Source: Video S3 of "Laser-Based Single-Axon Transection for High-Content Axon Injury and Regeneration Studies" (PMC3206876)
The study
The authors use a focused picosecond laser (1.064 µm, 6 ps pulses, 5 to 7.5 nJ, 5 s exposure) to cut single axons of RGC-5 cells, a retinal neuronal cell line given a neuron-like shape with staurosporine (316 nM). They film the injured cells for about a day and follow the cell bodies with tracking software.

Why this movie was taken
It is one of several examples of how individual cells respond to the cut. It is a single-panel transmission bright-field time-lapse of unlabelled cells in culture at 37°C; there are no fluorescent markers. An arrow labelled "injury site" marks the level of the laser cut. Black dots drawn on the images appear to be the cell body's positions found by the tracking software (the paper says this explicitly only for Video S1). A clock in minutes is printed on later frames, reaching about 1710 min. In the study each cell was imaged every 5 to 10 min. No scale bar is shown.

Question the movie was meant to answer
How do the cut axon and the cell body behave over the hours after laser injury?

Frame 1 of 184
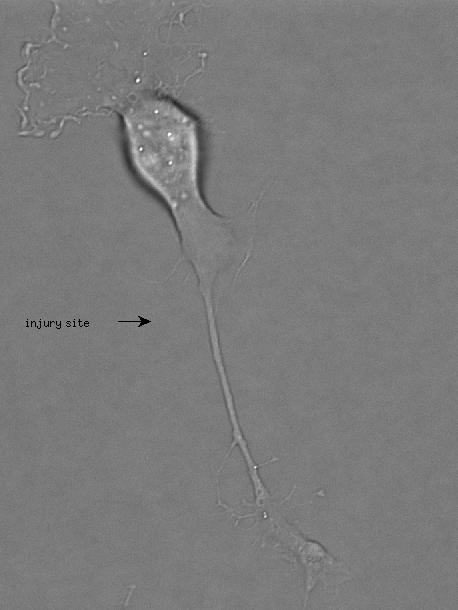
A single RGC-5 cell, given a neuron-like shape by staurosporine, is polarised and firmly spread, and its axon still looks intact. Staurosporine broadly inhibits kinases and, in other cells, relaxes actomyosin contractility, letting the cell body draw in around long, thin processes. Here the thick soma holds refractile granules, probably vesicles, lysosomes or lipid droplets. At one pole it spreads a thin lamella with a ruffled edge; at the other it narrows through a flat, webbed cone into one long axon. Fine side filaments, probably filopodia or retraction fibres, flank this cone and cluster near the far end, where the axon widens into a growth-cone-like terminal.

In neurons generally, microtubules stiffen such an axon and carry cargo between soma and tip, while actin and adhesions at both ends balance tension along it. The laser will cut the axon a short way below the cone, testing whether the isolated far segment survives, whether the stump retracts or regrows, and whether the soma moves once that anchor is lost.

The axon runs straight and continuous past the marked level, with no gap, swelling or beading. That suggests a taut, uninjured cell before the cut, though without a printed clock a very recent lesion too small to resolve cannot be excluded.

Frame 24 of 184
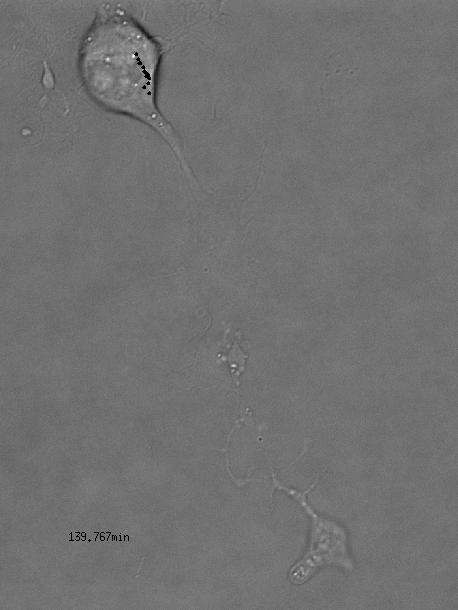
Cutting the axon releases the cell's tension and starts breaking up the severed segment, while the soma survives and pulls away. In the image stamped 0 min the shaft is already pinched and beaded at the cut and slack beyond it, and by 23 min it has become separate swellings and threads. The soma makes most of its shift away from the injury by 35 min, into the area its ruffled lamella had occupied. It then creeps on more slowly to 140 min and rounds up, while the webbed cone thins and withdraws into a short tapered stump. Lost anchorage with remaining pull from actomyosin or adhesions at the opposite pole probably drives this.

Such early fragmentation precedes typical Wallerian degeneration by many hours. In crushed optic nerve, calpain is active within 5 minutes and axon near the lesion fragments within hours, whereas Wallerian fragmentation takes 24-72 h (PMC5109185). Calcium entry with calpain cleavage, or mechanical collapse, is therefore likelier here. The terminal, spread at 0 min, is compact, lobed and granular by 23 min but holds its place, so degeneration is uneven. The stump shows no regrowth.

The unchanged opening is a held pre-cut image, so the axon first drawn was uninjured.

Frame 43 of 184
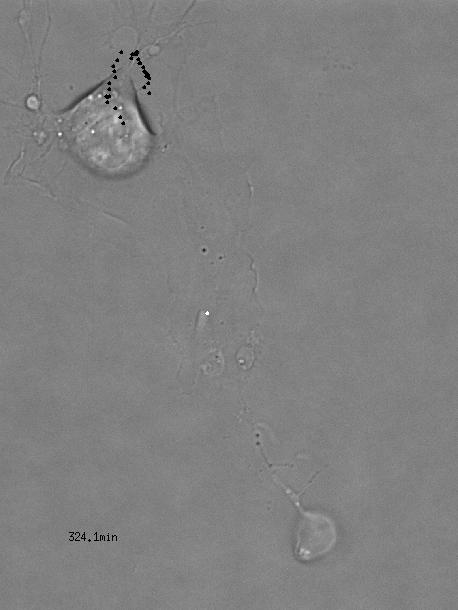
The soma reverses course and moves back toward the injury, so my earlier picture of steady pull from the opposite pole explains only the first phase. It drifts away until about 170 min, shifts sideways, then turns at about 200-225 min and speeds up through 324 min. Before the turn, from about 178 to 198 min, ruffled folds form along the injury-facing edge of the soma and short, shifting filaments sprout beside the stump. New protrusion on that side probably begins the reversal. No filament lengthens into a new axon, and between 266 and 295 min the stump disappears, probably reabsorbed into the rounding soma. The reversal begins more than an hour before the stump is lost, so that loss cannot be the trigger.

From about 285 to 324 min faint curved margins appear on both sides of the gap ahead of the soma, probably the edges of a very thin lamella. The soma bulges toward the cut while its rear is drawn into taut, concave edges tethered to threads, suggesting that adhesion or contraction has rebalanced; partial detachment is an alternative.

The severed terminal holds its lobed shape to about 226 min, then rounds into a smooth body by 266 min, probably through cytoskeletal breakdown and swelling. Shaft remnants round into vesicle-like bodies, consistent with continued uneven degeneration.

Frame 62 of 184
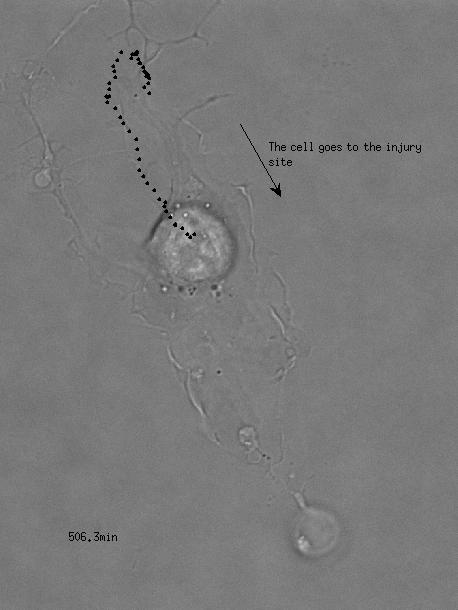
The soma is now crawling toward the injury, probably behind a broad, very thin lamella. It covers about one soma diameter from 324 to 420 min, then moves at roughly half that speed to 506 min. The margins that flanked the gap by 324 min become folded, ruffled edges from about 352 min and later border a wide sheet reaching nearly to the severed terminal's tail.

Actin polymerisation and new adhesions at the front, with contraction behind, would explain the directed advance. The rear supports this: the tether on one flank releases by 381 min, the edge on the opposite flank, facing a strand from the old fibre network, stays taut until it eases near 506 min, and branched fibres remain at the old site. Passive recoil after detachment now looks unlikely, though attraction to the debris is unproven.

The terminal stays in place, rounder and disconnected, as its tail shortens and loses side branches. A vesicle-like body shifts toward it, perhaps pushed by the advancing sheet. No replacement axon forms.

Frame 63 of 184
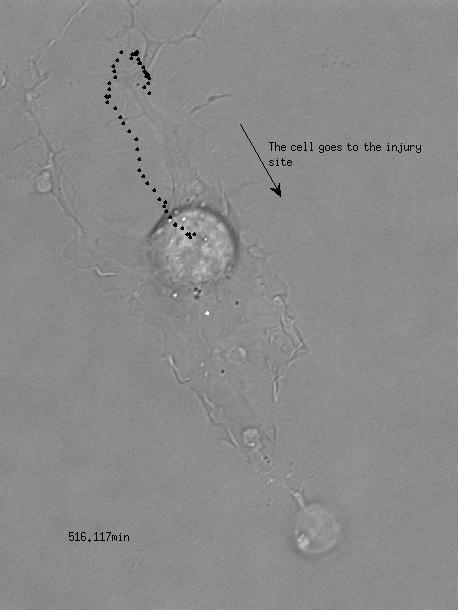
The soma is nearly at a standstill while the thin sheet ahead of it keeps remodelling, so over these 10 minutes protrusion and body movement are largely uncoupled. The latest tracked positions bunch together, but the sheet's margins change quickly. On one flank the long filament beside the soma disappears and angular folds appear farther forward; on the other, the edges break up and rearrange. This fits actin ruffling, with patches of edge folding back where adhesions fail, rather than a smooth advance.

Fewer of the dark granules at the soma's front are in focus, with one beside the front, so they show no clear outward transport. A ring-shaped body within the sheet stands out more clearly and is probably a vacuole or macropinosome, as expected behind a ruffling edge, though a focus shift could also reveal it. The rear edge on one side is still fairly straight, so the easing I noted near 506 min is incomplete and may still restrain the soma. The severed terminal is unchanged, and no axon regrows.

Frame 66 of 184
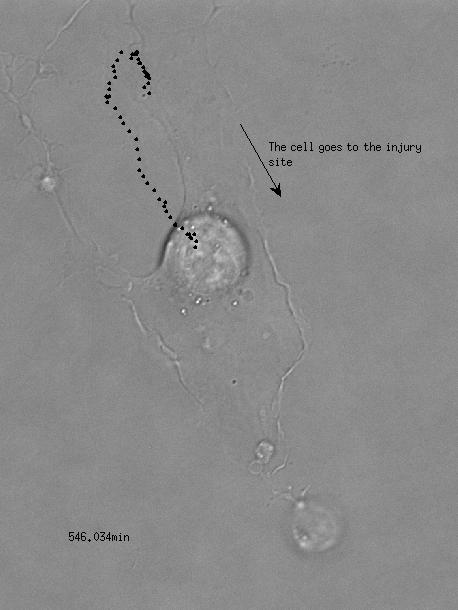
The soma starts inching forward again after its pause, and its trailing edge gives way in steps rather than all at once. Tracked positions bunch until about 526 min, then advance slightly to 546 min. On the tethered side, the straight rear edge becomes a concave arc by 536 min, anchored to the old fibre network, then deepens as its attachment shifts forward. Such arcs usually mark contractile membrane slung between adhesions, so rear detachment probably helps release the soma.

The sheet's flanks still rebuild within about 10 minutes: one margin folds, fades, then forms a long continuous ridge by 546 min, consistent with actin-driven ruffling. The vesicle-like body ahead shifts farther toward the severed terminal, perhaps carried by the sheet. Granules remain clustered ahead of the soma, while the ring-shaped body is irregular by 526 min and small and faint by 546 min. Such a short life suits a macropinosome shrinking after ruffle closure, though it could have left focus.

The terminal stays put, though its tail now bears several short filaments, so side-branch loss is not one-way. No axon regrows.

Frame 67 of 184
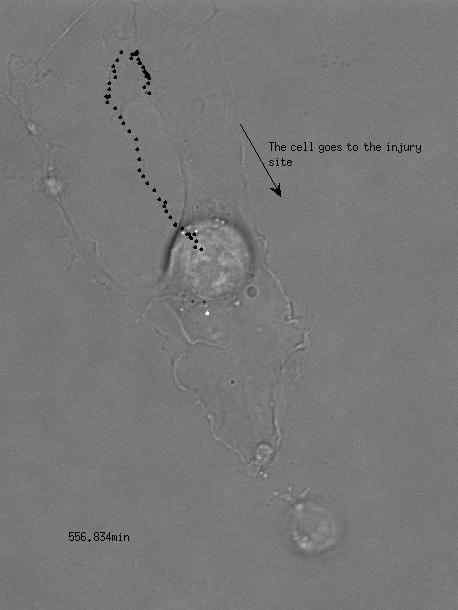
The soma keeps inching toward the injury while the sheet ahead of it is reshaped much faster, so the uncoupling of protrusion and body movement persists. Over about 11 minutes the soma makes only one short, slightly sideways step. On the tethered side, the concave rear arc steepens and its outer end fades near the old fibres, suggesting that this attachment is peeling or sliding forward under contraction, although a thin link may remain.

The sheet folds unevenly. Its long ridge on the opposite flank breaks into kinked pieces, and an angular fold appears just ahead of the soma on the tethered side. Farther forward, both margins now converge on the vesicle-like body, so the sheet probably reaches it; this supports contact or carriage by the sheet. Such rapid folding fits actin ruffling with local adhesion loss.

A ring-shaped body beside the soma sharpens, but nearby granules also change contrast, so a focus shift could explain it. The terminal stays in place, and no axon regrows.

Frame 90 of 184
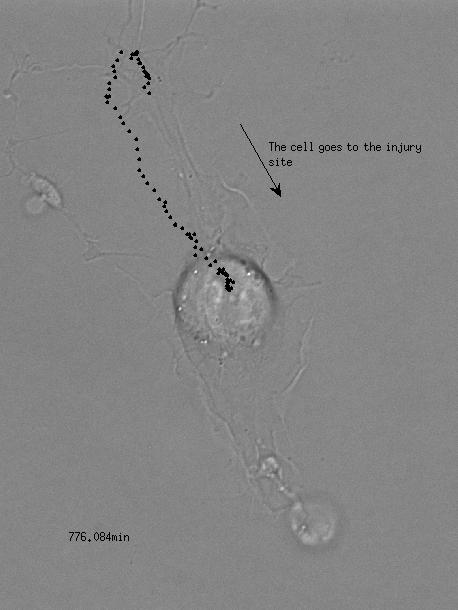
The soma reaches the level of the cut and nearly stalls again, while the sheet ahead of it reaches the severed terminal. It advances until about 635 min, takes one small further step by 700 min, then barely moves through 776 min. By about 700 min its centre is level with the original lesion, allowing for stage drift.

By 597 min a thin strand joins the vesicle-like body to the terminal, and by 738-776 min the narrowing sheet's folded margins extend past that body alongside the strand. This makes contact likely, but probably not fusion or repair, since the strand could be the terminal's own tail. The terminal holds its place until its slight shift toward the soma at 776 min, perhaps from traction.

On the tethered side, the link I suspected persists as a branched process to the old fibres. It thins by 738 min and parts from the soma by 776 min, leaving a branched remnant. The soma's taut flank then rounds without a forward jump, so this tether was probably not the main brake; balanced adhesion or weakened contractility is likelier. No replacement axon is evident.

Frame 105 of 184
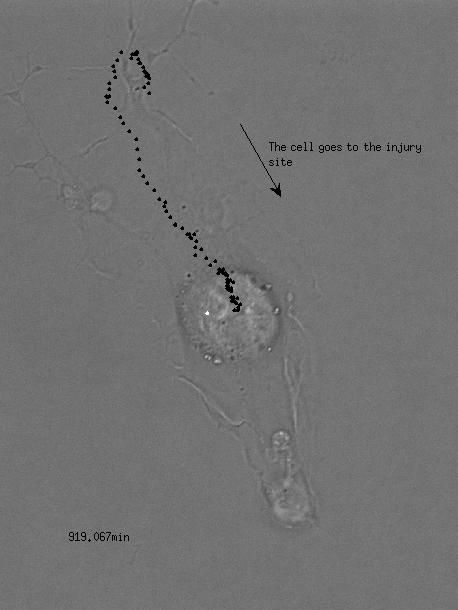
The sheet now appears to surround the severed terminal and draw it back, so the cell and its lost axon piece approach from both sides. The soma creeps past the level of the cut until about 890 min, then hardly advances. The terminal stays nearly still to 824 min, then shifts toward the soma along with its strand and vesicle-like body. By 900 min folded margins flank and cup the terminal, and by 919 min it is narrower with a blurred outline. Actin retrograde flow coupled through adhesions probably pulls it. Engulfment is possible, but overlap alone would look similar, and neither fusion nor digestion is shown.

The flank ridges lengthen, split and re-form between frames, some extending beside and behind the soma, so the lamella has broadened as the taut rear arc softens. On the formerly tethered side, the branched remnant broadens near the soma and ridges again bridge toward it, while its paired round bodies move inward. The cell has therefore regained contact on that side, probably through the spreading lamella rather than the old tether. No replacement axon is evident.

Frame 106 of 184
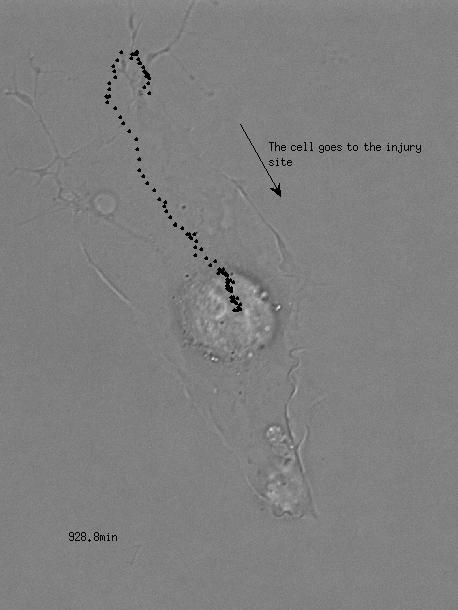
The severed terminal is still being drawn toward the soma while the soma itself holds almost still, so the sheet around the terminal probably pulls it in rather than the cell body advancing onto it. In about 10 minutes the terminal visibly shifts somawards. The vesicle-like body shifts less, so the two draw closer and the strand between them shortens. The terminal's far edge becomes scalloped, as expected if membrane there is ruffling or crumpling as the terminal is pulled back. Its contents look coarser and more granular, which could mean further breakdown, but a focus change could add to this.

The sheet's flanks rebuild again. On the formerly tethered side the thick fold flattens into a long, faint, nearly straight margin from the old fibres to the terminal, probably membrane held between distant adhesions. On the other flank the straight ridge buckles into a kinked fold, and a new ridge runs behind the soma. Engulfment remains unproven, and no replacement axon appears.

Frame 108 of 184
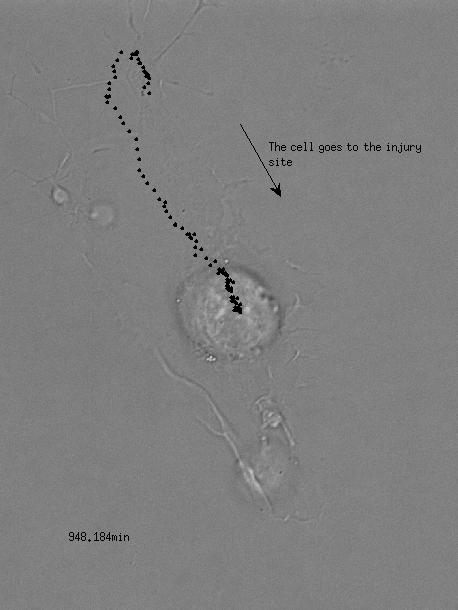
The lamella folds its side edges back in places while the severed terminal keeps moving toward a nearly stationary soma. The vesicle-like body leads by 939 min, then pauses while the terminal catches up by 948 min. Their gap therefore does not close steadily, as I implied earlier, and traction on them is probably intermittent.

On the formerly tethered side, the long straight margin breaks up, then a thick, branched ridge condenses between the area ahead of the soma and the terminal. On the other flank, a continuous ridge with angular folds falls apart within 10 minutes into short filaments beside the soma, resembling retraction fibres. Local adhesion loss with fold-back of the edge would explain both changes; stronger actomyosin contraction is possible but not shown. On the formerly tethered side, threads from the old fibre network are hard to see at 948 min, leaving round bodies and short processes, which could be withdrawal or a focus change.

The terminal loses its coarse granularity and looks smoother. Covering by the sheet, loss of contents or a focus change could explain this, so engulfment remains unproven. No replacement axon is evident; the ridge is more likely folded membrane.

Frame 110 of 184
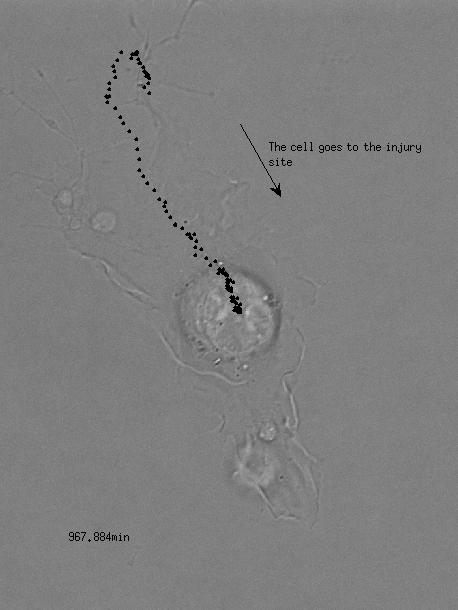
The lamella re-forms its folded edges almost at once, so the fold-back at 948 min was a brief phase of ruffling. The thick ridge on the formerly tethered side is gone from beside the terminal by 958 min. Separate folds lie closer to the soma, and by 968 min one curves around its front. On the opposite flank a long ridge appears behind the soma, then mostly fades, while another extends forward past the terminal. Cycles of actin protrusion, adhesion failure and fold-back fit this speed, and the soma barely moves meanwhile.

The terminal pauses in its approach and shifts sideways, while the vesicle-like body slips back slightly toward it, so traction seems intermittent and changes direction. The terminal turns compact and textured again by 958 min, then broader and cupped; its earlier smoothness was therefore probably overlying membrane or focus, not lost contents. Threads also reappear toward the paired round bodies, so the old network had probably not withdrawn. Engulfment remains unproven, and no axon regrows.

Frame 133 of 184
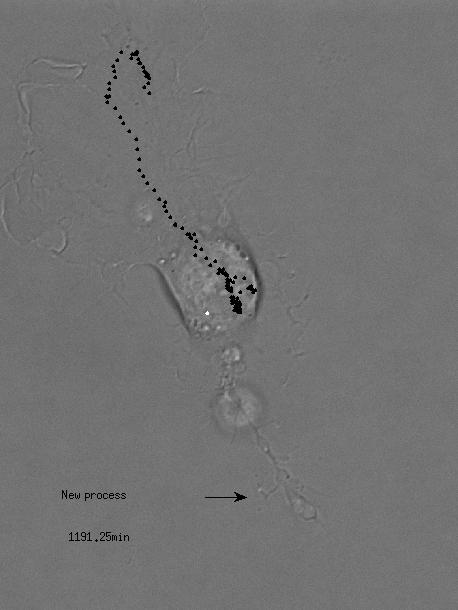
The cell begins to repolarise: its front narrows into a process while a broad ruffled lamella spreads from its rear flank by 1113-1191 min. The soma stops advancing and drifts slightly backward and sideways, forming taut concave edges; the late tracking dots probably follow the refractile edge, since they go the other way.

The vesicle-like body nears the soma by 1074 min, and the severed terminal follows, fastest until then. My earlier report that its approach had stopped therefore described only a pause.

Beyond the terminal, the triangular sheet narrows into the thin, branched, bulb-ended strand labelled "New process" at 1191 min. Its far tip hardly moves, so this process was probably shaped by lamellar collapse and terminal withdrawal between anchored ends, rather than extension by an advancing growth cone. Ridges on the opposite flank give way to branched filaments, consistent with retraction fibres. Granular strands link soma, vesicle-like body and terminal, but cytoplasmic continuity, and thus true axon regrowth, remains unproven.

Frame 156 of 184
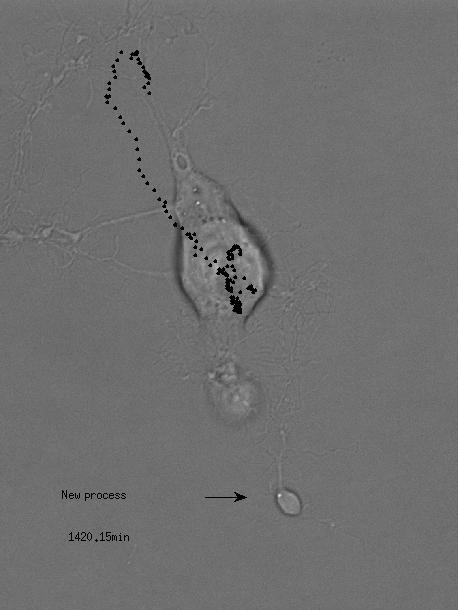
The cell settles into a spindle shape pointing away from the cut, and its labelled "new process" fails to mature. The rear lamella I described narrows into a tapered cone by 1339 min, with thin branched processes reaching outward. These could be true outgrowths or, as lamellar membrane withdraws, strands left between anchored points. The soma drifts slightly rearward, mostly before about 1340 min, with taut concave flanks at its front by 1379-1420 min. Balanced pull between two ends probably holds it there.

The labelled process's tip rounds into a smooth bulb by 1230 min and barely moves, while its strand thins and is hard to follow by 1309 and 1379 min. At 1420 min a strand from the bulb runs toward filaments beside the terminal. This supports collapse or retraction over sustained regrowth, though a thin link may persist.

The severed terminal stays put. The vesicle-like body moves back against it by 1309 min, so its approach to the soma was not lasting, and fusion remains unproven.

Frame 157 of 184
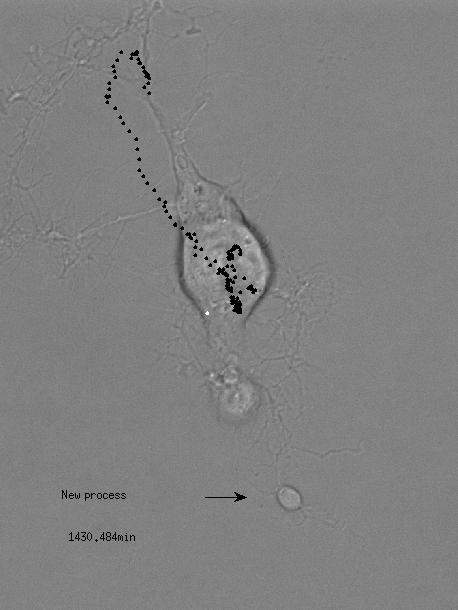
The soma holds its position while its thin attachments turn over within 10 minutes, so remodelling is now mostly in the periphery. On the formerly tethered side, the lower of two links from the old fibre network is no longer visible, and short branches hang from the network instead. The upper link persists. The soma does not recoil, so the lower strand probably carried little load, and the balanced pull I proposed must come mainly from elsewhere, perhaps the two tapered ends.

Branched filaments become denser beside the front and the severed terminal, and a side branch extends from near the labelled process's strand. Rapid filopodial growth could explain this, though a focus shift may reveal existing fibres. The process's bulb becomes smaller and rounder with a fainter strand, consistent with continued failure rather than regrowth. The ring-shaped body at the base of the rear process persists with softer contrast, so it is probably a stable vacuole and the focus has shifted slightly. The terminal stays separate from the soma, shifting only slightly sideways.

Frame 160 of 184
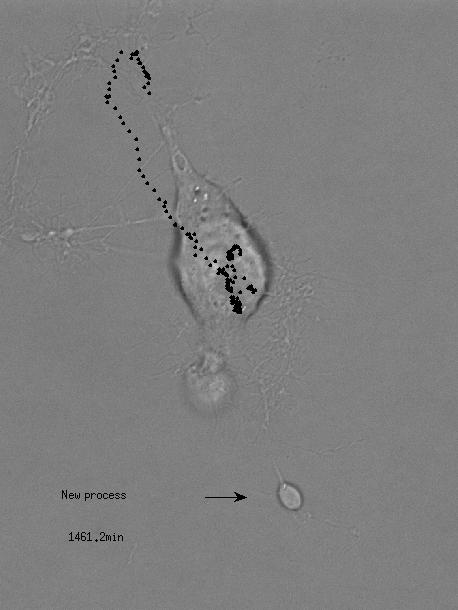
The severed terminal now seems loosely held. The vesicle-like body swings first, toward the formerly tethered flank by 1440 min, while the terminal stays near its old place. By 1451 min the terminal follows, swinging the same way and slightly nearer the soma until the two are pressed together again. Because the soma barely moves, local loss of adhesion probably freed them. The fine filaments beside the terminal on that flank had largely gone by 1440 min, before its swing, while those opposite persist. Its blurred outline suggests it has lifted from the substrate, though swelling or a focus change is possible.

The "new process" bulb becomes a teardrop with a stalk by 1440 min, and at 1451 min branched strands run from it toward the filaments beside the soma's front. A thin link therefore persisted, probably under tension, but it fades again by 1461 min, so this is not sustained regrowth.

The rear process's distal thread fades, leaving a shorter branched taper in focus, as refractile granules appear in its cone; its ring-shaped body stays in place. The lower side link is visible again by 1440 min, so its earlier disappearance was probably a focus effect rather than detachment.

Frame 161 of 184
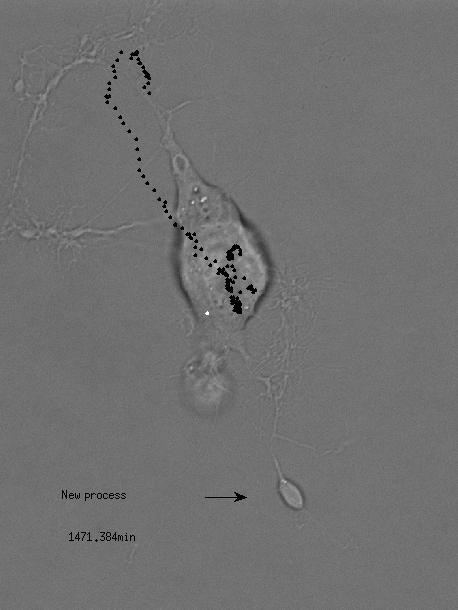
The cell keeps its spindle shape and position while its thin processes reappear at both ends, so the soma still seems held by balanced attachments. The rear taper again carries a clear branched distal thread, and a branched strand again runs from the "new process" bulb toward the filaments beside the soma's front. Because fine processes sharpen in several places at once, a focus shift probably explains much of this. The fading of the thread and strand by 1461 min was therefore probably not real loss, though fast regrowth of fine branches is possible.

The bulb itself narrows into a spindle in line with its stalk, as expected if the strand pulls on it. This shows a persisting link, not an advancing growth cone. On the formerly tethered side, the link to the old fibres looks thicker and wavier, perhaps slacker, and the soma does not recoil. The severed terminal stays put, with fine filaments now visible between its near end and those on the opposite flank.

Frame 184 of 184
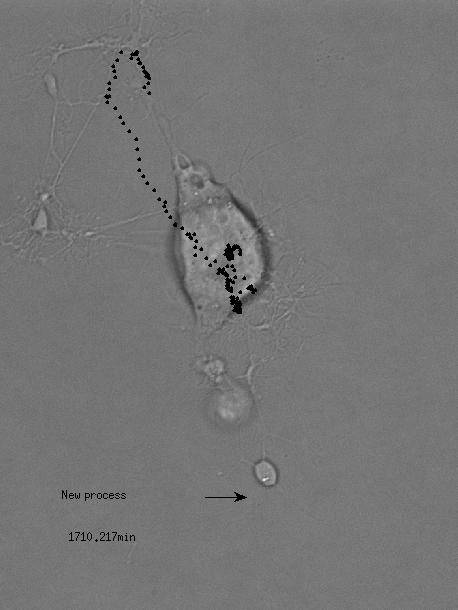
The soma ends the record alive-looking and held in place, but without a sustained new axon. The labelled process is failing: its bulb is pulled somaward, mostly between about 1490 and 1543 min, and rounds up as its trailing thread is lost and its stalk fades. Loss of distal adhesion under tension would explain this, since a growth cone would advance.

The severed terminal swings back to its former line by about 1543 min, so its earlier sideways shift was reversible and it still seems loosely held. The soma's front briefly narrows into a neck reaching the vesicle-like body by 1594-1626 min. By 1667 min that body and the terminal have slipped back, and the neck then recedes. This contact therefore did not become reconnection, though a thin link cannot be excluded.

The rear cone becomes blunter and gathers vacuole-like bodies, possibly from membrane retrieval or stress. The wavy side link is replaced by straighter, thinner threads as the old network's thick strand thins into separate nodes by 1626 min, so tension is probably redistributed.

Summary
An RGC-5 axon normally links the soma to an adhesive terminal under tension. By 23 min after the cut, the shaft had broken into swellings and threads, and the soma shifted away. It turned back at about 200-225 min, more than an hour before its stump disappeared, then crawled toward the injury to about 506 min behind a thin, ruffling lamella. It slowed and crept on; its centre reached the level of the cut by about 700 min and passed it by about a third of a soma diameter by 890-930 min.

The severed terminal rounded up by 266 min. The lamella reached it by about 776 min, and it moved somaward, mainly between 824 and 1074 min. The lamella then narrowed into the labelled "new process" by 1172-1191 min as the soma drifted slightly back and became a spindle. The process's bulb retracted by about 1543 min. Actin protrusion, changing adhesions and contraction probably drove these movements; the soma still looked alive at 1710 min.

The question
The movie answers this partly. It clearly shows the axon shaft fragmenting by 23 min (frame 12), the soma retreating and then reversing (frames 12-62), and the soma reaching the cut level (frame 82). It also shows the separated terminal rounding up yet persisting to the end, rather than disintegrating completely. A labelled process appears by 1172 min (frame 131), but its bulb later rounds and moves somaward (frames 136 and 168), so sustained axon regrowth is not shown. Without markers, the movie cannot prove cytoplasmic continuity, reconnection, engulfment or molecular cause. With one cell and no uncut control, it cannot show that injury directed the soma's crawl; in a companion movie (Video S4) a cut cell migrates away from its lesion instead. RGC-5 stocks have also proved genetically identical to 661W, a mouse photoreceptor line (PMC3762563), so this is a model neurite rather than a ganglion cell axon.

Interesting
First, the soma reverses toward the lesion before its stump disappears, just after ruffles form on its injury-facing edge. This could be attraction to injured material, or crawling freed by lost axonal tension. I am sure of the reversal but unsure of the cause. Comparing cut with uncut cells, removing or displacing the distal piece, and inhibiting Arp2/3 or myosin II would test this.

Second, the severed terminal moves somaward while the soma nearly stops, suggesting that the lamella pulls it through actin flow. I am confident of the motion and moderately confident of the traction. LifeAct imaging with traction-force microscopy would test this; differently labelled membranes plus a lysosomal pH probe would test fusion and engulfment.

Third, the "new process" appears as the lamella narrows, while its far tip hardly moves. It may be a retraction strand rather than regrowth. I am moderately confident. Labelled tubulin and EB3 comets would show whether it has growing microtubules, and photobleaching a cytosolic label would test continuity with the soma.

